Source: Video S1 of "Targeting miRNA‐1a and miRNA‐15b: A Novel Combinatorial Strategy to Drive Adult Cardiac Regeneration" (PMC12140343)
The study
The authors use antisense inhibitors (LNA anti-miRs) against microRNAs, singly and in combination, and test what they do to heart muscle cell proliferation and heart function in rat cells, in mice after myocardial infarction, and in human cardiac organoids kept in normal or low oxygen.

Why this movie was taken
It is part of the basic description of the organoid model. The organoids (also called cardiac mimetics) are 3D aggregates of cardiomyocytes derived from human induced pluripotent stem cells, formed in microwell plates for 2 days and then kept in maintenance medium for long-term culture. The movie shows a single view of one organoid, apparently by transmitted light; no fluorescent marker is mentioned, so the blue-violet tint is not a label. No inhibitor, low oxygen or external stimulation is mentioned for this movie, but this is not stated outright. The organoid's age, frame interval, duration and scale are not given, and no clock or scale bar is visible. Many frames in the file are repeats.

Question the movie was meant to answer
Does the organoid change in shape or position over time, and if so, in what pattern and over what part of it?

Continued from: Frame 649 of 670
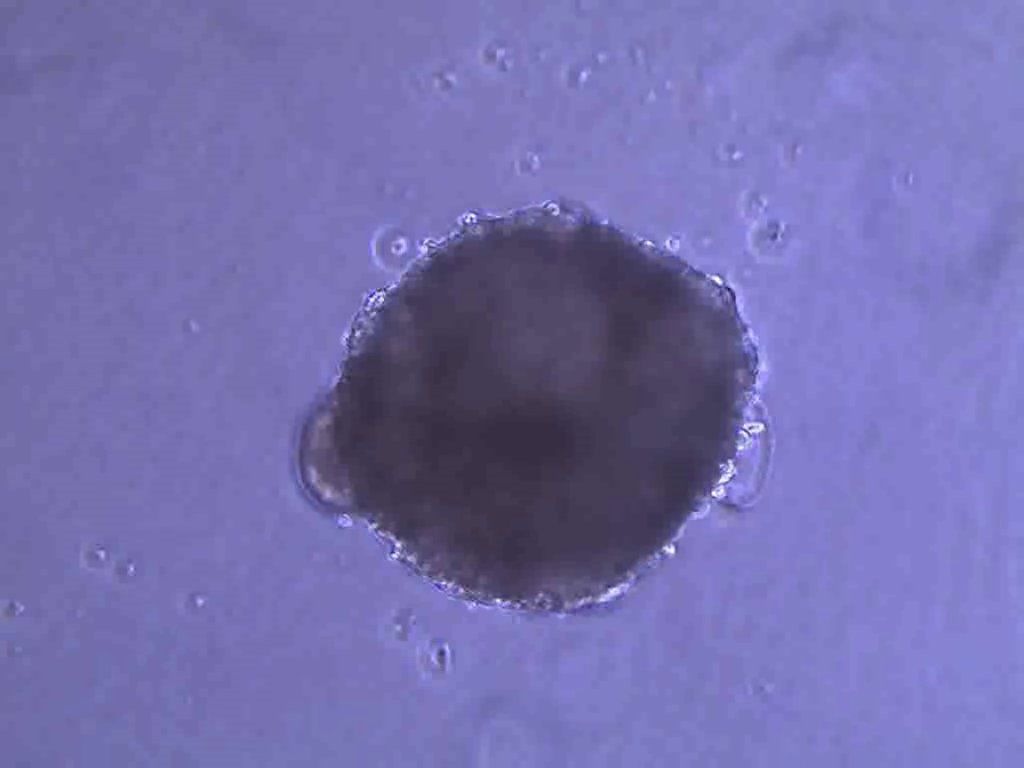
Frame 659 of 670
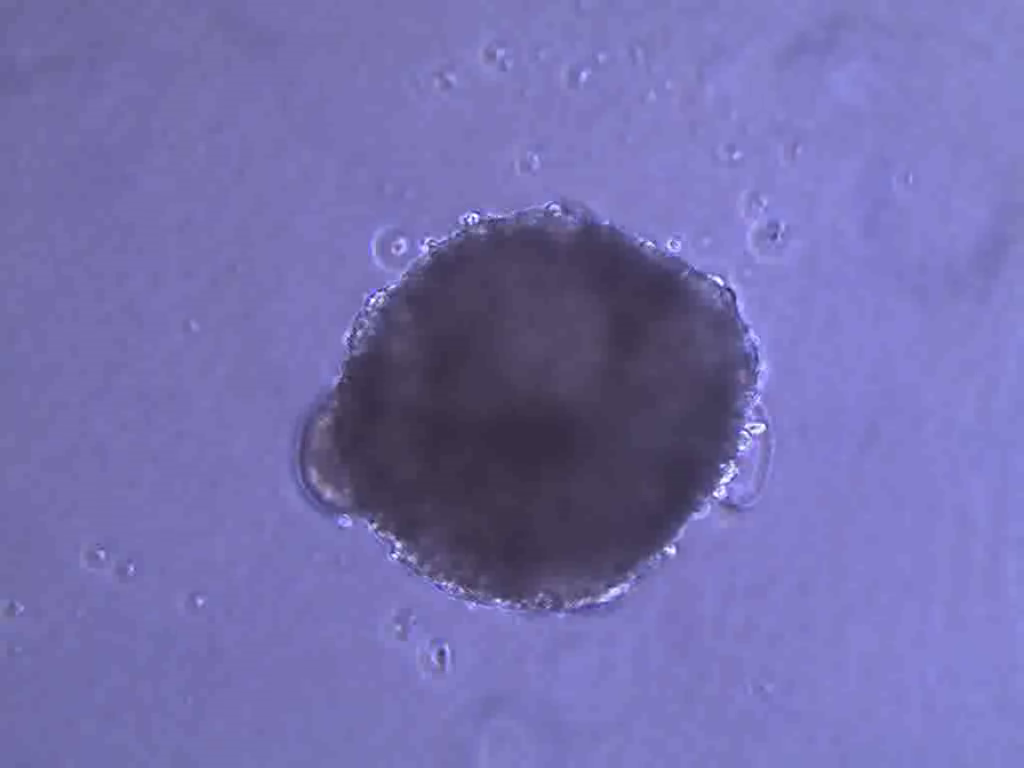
The organoid rests late in its sixth diastole, probably with cytosolic calcium low and most cross-bridges detached, and then takes the first step of a seventh beat. Its margin, both domes and the pale central patch keep their relaxed form, with no change above flicker, until about frame 655. By 657 refractile cells on the upper margin and beside the thinner dome have moved slightly toward that dome's side, while the lower flank near the opposite dome and the free cells have not. The shift is only about a tenth of a full excursion, but it clearly exceeds the flicker of the preceding frames. It has the direction and the leading side of the earlier onsets, and it comes when the spacing of about 100 frames predicts.

The lack of further recoil before it suggests that stored strain had been spent. The early, one-sided shift fits the first cross-bridges taking up slack on the side that leads each beat. Whether those cells are excited first, or merely sit where force shows first, cannot be told from motion; any pacemaker drift during the pause also remains inferred.

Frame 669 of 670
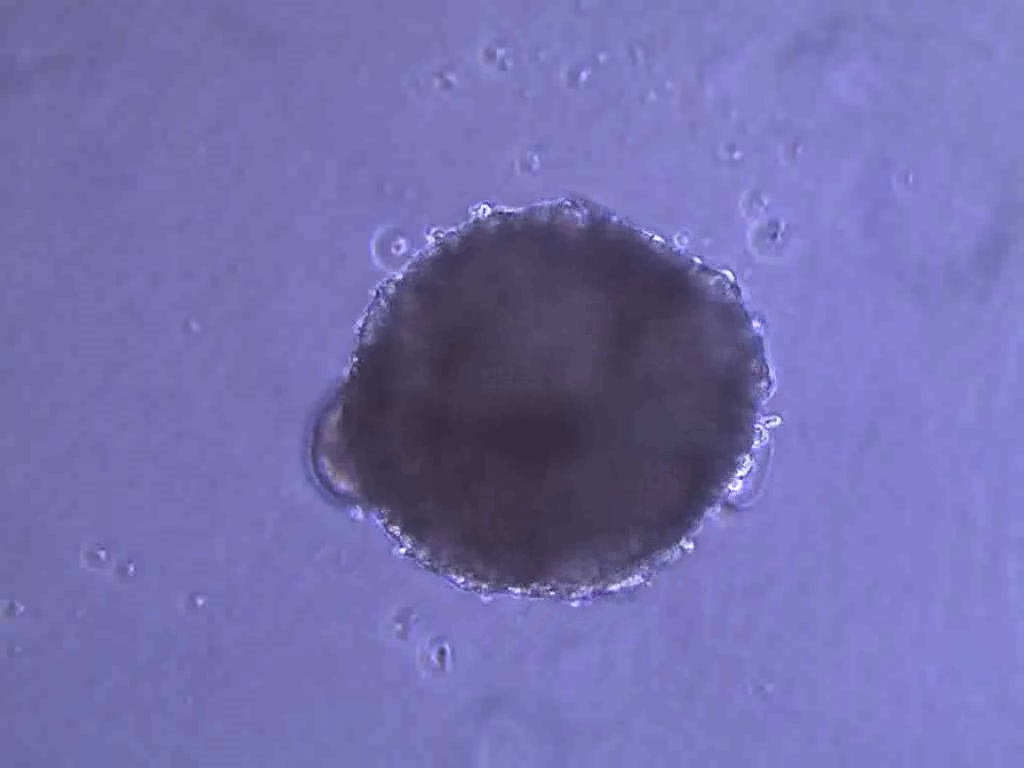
The organoid carries its seventh beat to nearly full contraction, most likely because another shared action potential has released calcium through its coupled cardiomyocytes. The whole margin moves toward the thinner dome and slightly upward in successive steps, slowing toward the end, while the free cells stay put. The lower border lifts, the pale central patch fades, and cells beside and below the thinner dome travel farthest, overlapping a dome whose outer edge barely moves.

The flank beside the opposite dome starts slowly, then covers more ground than the upper margin in the last steps. By the final frame some of it has moved about as far, so its small early movement is again mostly a delay.

Seven onsets 99 to 101 frames apart, with six completed relaxations and excursions of nearly equal size, show regular, organoid-wide movement without visible fading. A dominant internal pacemaker with wide electrical coupling fits best, in line with the authors' caption of spontaneous contraction; passive dragging of some tissue remains possible, and the missing time scale hides the true rate. The movie ends before this recoil.

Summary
The organoid behaves as one beating tissue of human iPSC-derived cardiomyocytes. In such cells, an action potential triggers calcium entry and release from the sarcoplasmic reticulum, which SERCA refills [PMC3069979]; sarcomeres shorten, and elastic strain then restores shape. None of these molecular steps is visible here; the evidence is movement.

The movie opens on a slow, fading creep, probably the tail of an earlier recoil, and the tissue is still by about frame 55. Seven contractions begin within about two frames of 55, 157, 255, 355, 455, 555 and 657. Each time, the muscle shifts toward the thinner dome by up to a twentieth of the ball's width, lifts its lower border and smooths its margin, and its pale central patch fades slightly. It peaks 15 to 20 frames after onset, recoils more gradually, and creeps to rest before the next beat. Six relaxations finish; the seventh falls beyond the end. Excursions are nearly equal in size, the peak shapes near 171, 371 and 573 match closely, and so do the resting shapes near 155 and 249, so neither fading nor contracture is evident.

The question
Yes: the organoid changes both position and shape, in a regular cycle of seven contractions 99 to 101 frames apart. Its whole visible margin takes part, though unequally and not quite at once, while free cells nearby stay still; compare rest (155, 545) with contraction (171, 371, 669). Most of the movement is a shared shift; the change of shape is smaller, about 1% in length and width, with the outline's area nearly constant. The movie answers clearly that movement is rhythmic and organoid-wide. It answers only partly how much of the tissue actively contracts, because strong regions could drag or rock passive ones and the interior is too thick to see. The missing time scale prevents a beat rate. The authors' caption calls the contraction spontaneous; the movie alone could not show that.

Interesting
The muscle always moves toward the same flank, becoming slightly longer that way and narrower across, with little loss of projected area. Uneven muscle, stiffness or dish contact could set this direction. I am confident of the pattern, not the cause. Rotating or suspending the organoid, with calcium imaging and sarcomere staining, would separate these.

The thinner dome's outer edge stays nearly still as muscle advances over it, whereas the opposite dome rides along. The domes may differ in attachment or content: one perhaps a soft fluid blister or stuck to the dish, the other joined to muscle. I am fairly sure of the difference, unsure of its meaning. Viability dye, troponin and epithelial or stromal markers, and gentle detachment would help.

The side near the opposite dome trails the upper margin in every beat: by about one to four frames on the way in, and by about two to seven on the way out, a few percent of the cycle. I am confident of the order. Spreading excitation, longer contraction there, or a mechanical delay as that side is dragged or rolled could each produce it, and motion cannot choose between them. Fast, unrepeated imaging of calcium or voltage together with motion would decide.

